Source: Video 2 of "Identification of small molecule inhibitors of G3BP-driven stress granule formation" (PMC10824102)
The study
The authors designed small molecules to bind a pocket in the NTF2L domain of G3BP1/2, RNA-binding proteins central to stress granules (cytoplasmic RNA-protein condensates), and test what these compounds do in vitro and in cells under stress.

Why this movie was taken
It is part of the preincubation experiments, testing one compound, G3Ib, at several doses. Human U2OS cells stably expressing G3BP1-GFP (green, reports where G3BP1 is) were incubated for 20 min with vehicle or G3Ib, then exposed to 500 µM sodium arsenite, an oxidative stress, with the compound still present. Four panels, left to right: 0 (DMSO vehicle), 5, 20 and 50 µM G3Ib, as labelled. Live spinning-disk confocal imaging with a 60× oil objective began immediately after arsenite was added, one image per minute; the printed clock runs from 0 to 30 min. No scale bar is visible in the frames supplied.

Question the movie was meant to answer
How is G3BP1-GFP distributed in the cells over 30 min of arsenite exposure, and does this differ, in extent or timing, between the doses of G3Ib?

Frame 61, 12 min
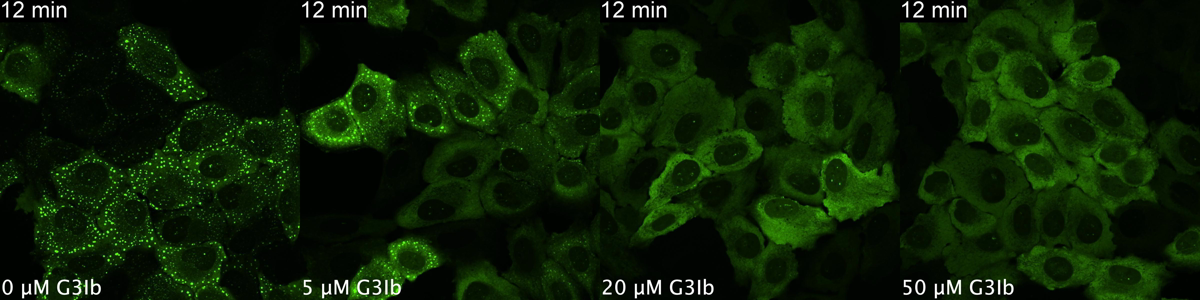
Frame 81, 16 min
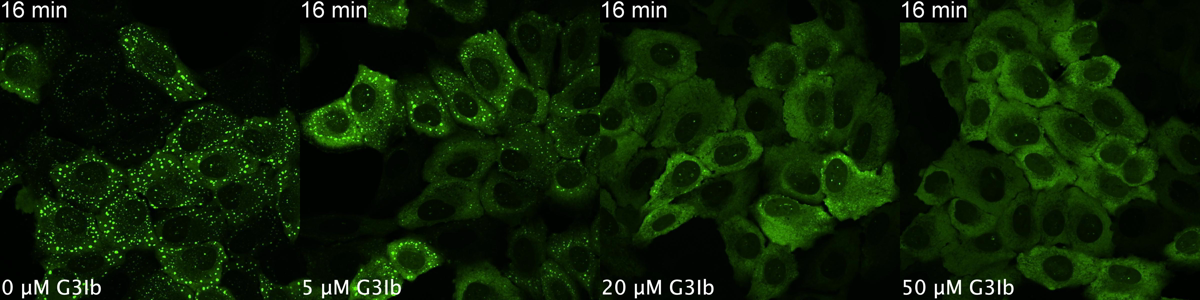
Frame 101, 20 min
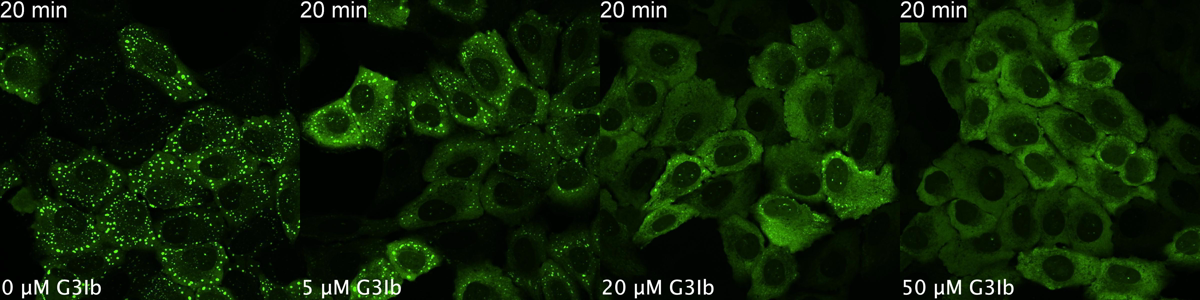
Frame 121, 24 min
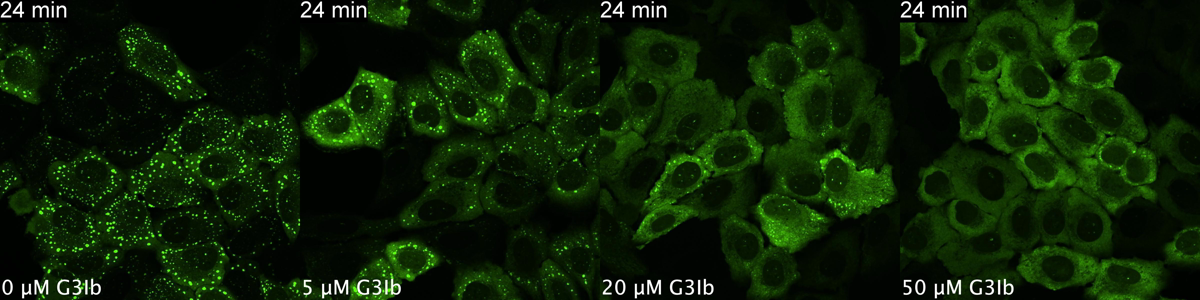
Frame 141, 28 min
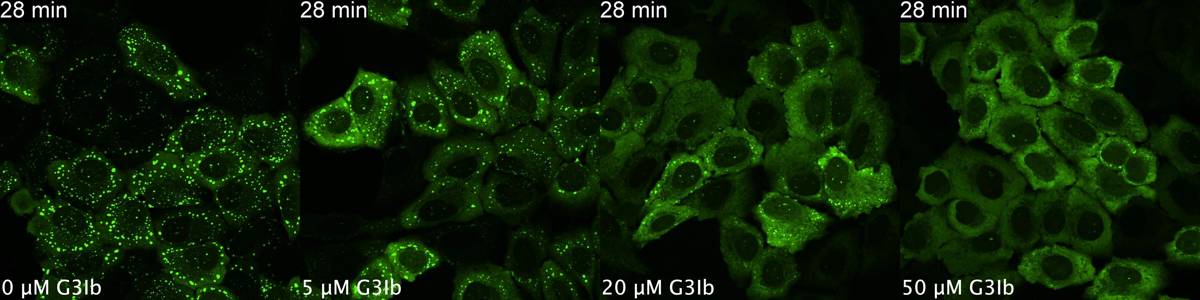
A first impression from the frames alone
Partial inhibition turns a cell-wide switch into slow, regional spread of condensation. Seen: vehicle cells become granular throughout within a minute or two. In the bright 20 µM cells, puncta appear first in the cytoplasmic rim by the nucleus, then along the facing margins by about 17-18 min, and only from about 21 min across the remaining cytoplasm of the lower cell; the middle of the other cell stays comparatively smooth. Inference: near the condensation threshold, local differences in free mRNA, G3BP1, crowding or compound decide where granules form, so the drug exposes a hidden permissive map. Lower contrast in thick cytoplasm is an alternative.

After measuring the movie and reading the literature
Two half-drugged cells turn granular patch by patch
In two bright cells given a middle dose of a stress-granule blocker, granules appeared in some regions many minutes before others, more so than in five untreated cells, but most other cells at that dose did not clearly show it and the cause is untested, partly because the two cells pulled apart at the same time.

Tests that cannot be run come first: there is no volume marker, RNA probe, compound signal, 3D stack or pocket mutant, so the proposed hidden permissive map is untested. The test for a general effect came out against it: by two onset rules, sector spread exceeded scrambled sectors in 5 of 11 and 3 of 11 automatically outlined 20 uM cells.

What is seen is narrower. Stress granules form as G3BP1 cross-links mRNA released from ribosomes. In both named 20 uM G3Ib cells, granules appear region by region. Contiguous regions differ more than scrambled ones from the same cell (rise: 0 of 300 scrambles as large in either cell; onset: 0 of 300 and p=0.047). Margins pass threshold at about 17 min, while the lower body and upper middle reach half-rise at 26-27 min. Inserted margin-sized spots are recovered 93% of the time in the slow regions, so large granules were not merely hidden, but fainter ones could be. A rim-first step is not secure.

The comparison with vehicle is mostly right. Region onset SD is 0.5-2.6 min in five vehicle cells against 7.4-7.8 in the pair, with unstarted regions inflating the latter. It is not absolute: 2 of 5 vehicle cells have regional rise beyond chance, and 3 of 4 hand-measured cells have a small juxtanuclear zone that lags by 5-7 min. I first read this as the same edge-before-centre order, only stretched. A wider test does not support that: in 100 no-inhibitor cells the inner ring is later/same/earlier in 33/41/26, or 57/23/20 by half-rise, with median lag 0-1 min. Relative spread in the pair is also larger than in vehicle.

A missed event limits the reading. The pair pulls apart at 16-18 min, the gap growing from 178 to 465 px, as the facing margins turn sharply granular. Some regions had already started by 12-16 min, and another opening produced no burst, so retraction is a confound rather than a demonstrated trigger.

The brightest G3Ia cell became granular on several sides together. The paper plots the dose-dependent delay but not regional order in what I read. PMC3216988 already states that granules begin peripherally, whereas PMC4482703 reports no early preference. What remains is a real but two-cell pattern, selected by eye, of uncertain cause. Slowed assembly that makes ordinary regional differences visible is my preferred explanation at about 55%, inferred and not shown.

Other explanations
(1) Drug reveals a local permissive map set by mRNA, G3BP1, crowding or compound, about 20%. For: the pair's patchiness exceeds all vehicle cells measured in onset SD (2 v 5 cells). Against: not distinct in most other 20 uM cells; no mRNA, volume or compound signal; untestable here.
(2) Visibility in thick or shifting cytoplasm, about 15%. For: body mean rises from 92 to 121 over the movie, and amplitude-20 spots are missed about half the time. Against: ordinary margin-sized spots are detectable there.
(3) Retraction causes the margin granules, about 10%. For: margin spots jump as the gap opens; ring count 4 to 11 between 16 and 18 min. Against: several regions of the pair start at 12-16 min, before the gap; an opening at 3-4 min gave no burst, and one at 25-26 min in the 50 uM panel followed an existing rise. One coincident event of three useful openings examined in drug panels; others found in vehicle and 5 uM of Video 1 are not informative.

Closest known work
PMC3216988 (opened by passages), nearest: says granules form initially in the cell periphery, then coalesce near the nucleus along microtubules, citing Kolobova 2009 (not opened); darinaparsin leaves them small and incomplete. Same: early peripheral granules and a compound that leaves assembly incomplete. Differs: HeLa, microtubule mechanism, no per-region onset times, no G3BP inhibitor.
PMC4482703 (opened by passages): TIA1-GFP HeLa, arsenite; no location preference early, perinuclear later. My no-inhibitor result (little or no edge-to-centre lag) fits this better.
PMC10088059 (opened by passages): ER contacts and granule fission; mechanism lead only.
PMC11347133 (opened by keyword): no match.
PMC10824102 (source, opened): the delay.
Left as new: minutes-long regional onset in two cells under partial NTF2L-pocket inhibition.

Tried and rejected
My own earlier claim that vehicle cells generally show the same edge-before-centre order: withdrawn. Proportional stretch as shown: withdrawn, no noise floor in a check and contradicted for the pair by a check. Panel drift: rejected. Panel-wide focus jump at 17-18 min: not supported; a panel-wide texture dip and 0.65 px jitter exist at 26 min, so the 26-27 min t50 values are less secure. Local-contrast onset maps: too noisy at 20 and 50 uM. Saturation: negligible at 20 uM. Local 'brighter condenses later' trend: r=+0.21 on 33 tiles in G3Ib, 0.00 in G3Ia; not repeated. Vehicle juxtanuclear lag as invisibility: amplitude-20 spots recovered 95-98% there, amplitude 15 only 40-66%. Limits: automatic cell territories are nearest-nucleus, not true borders; hand outlines and ROIs were chosen by eye; single optical plane.

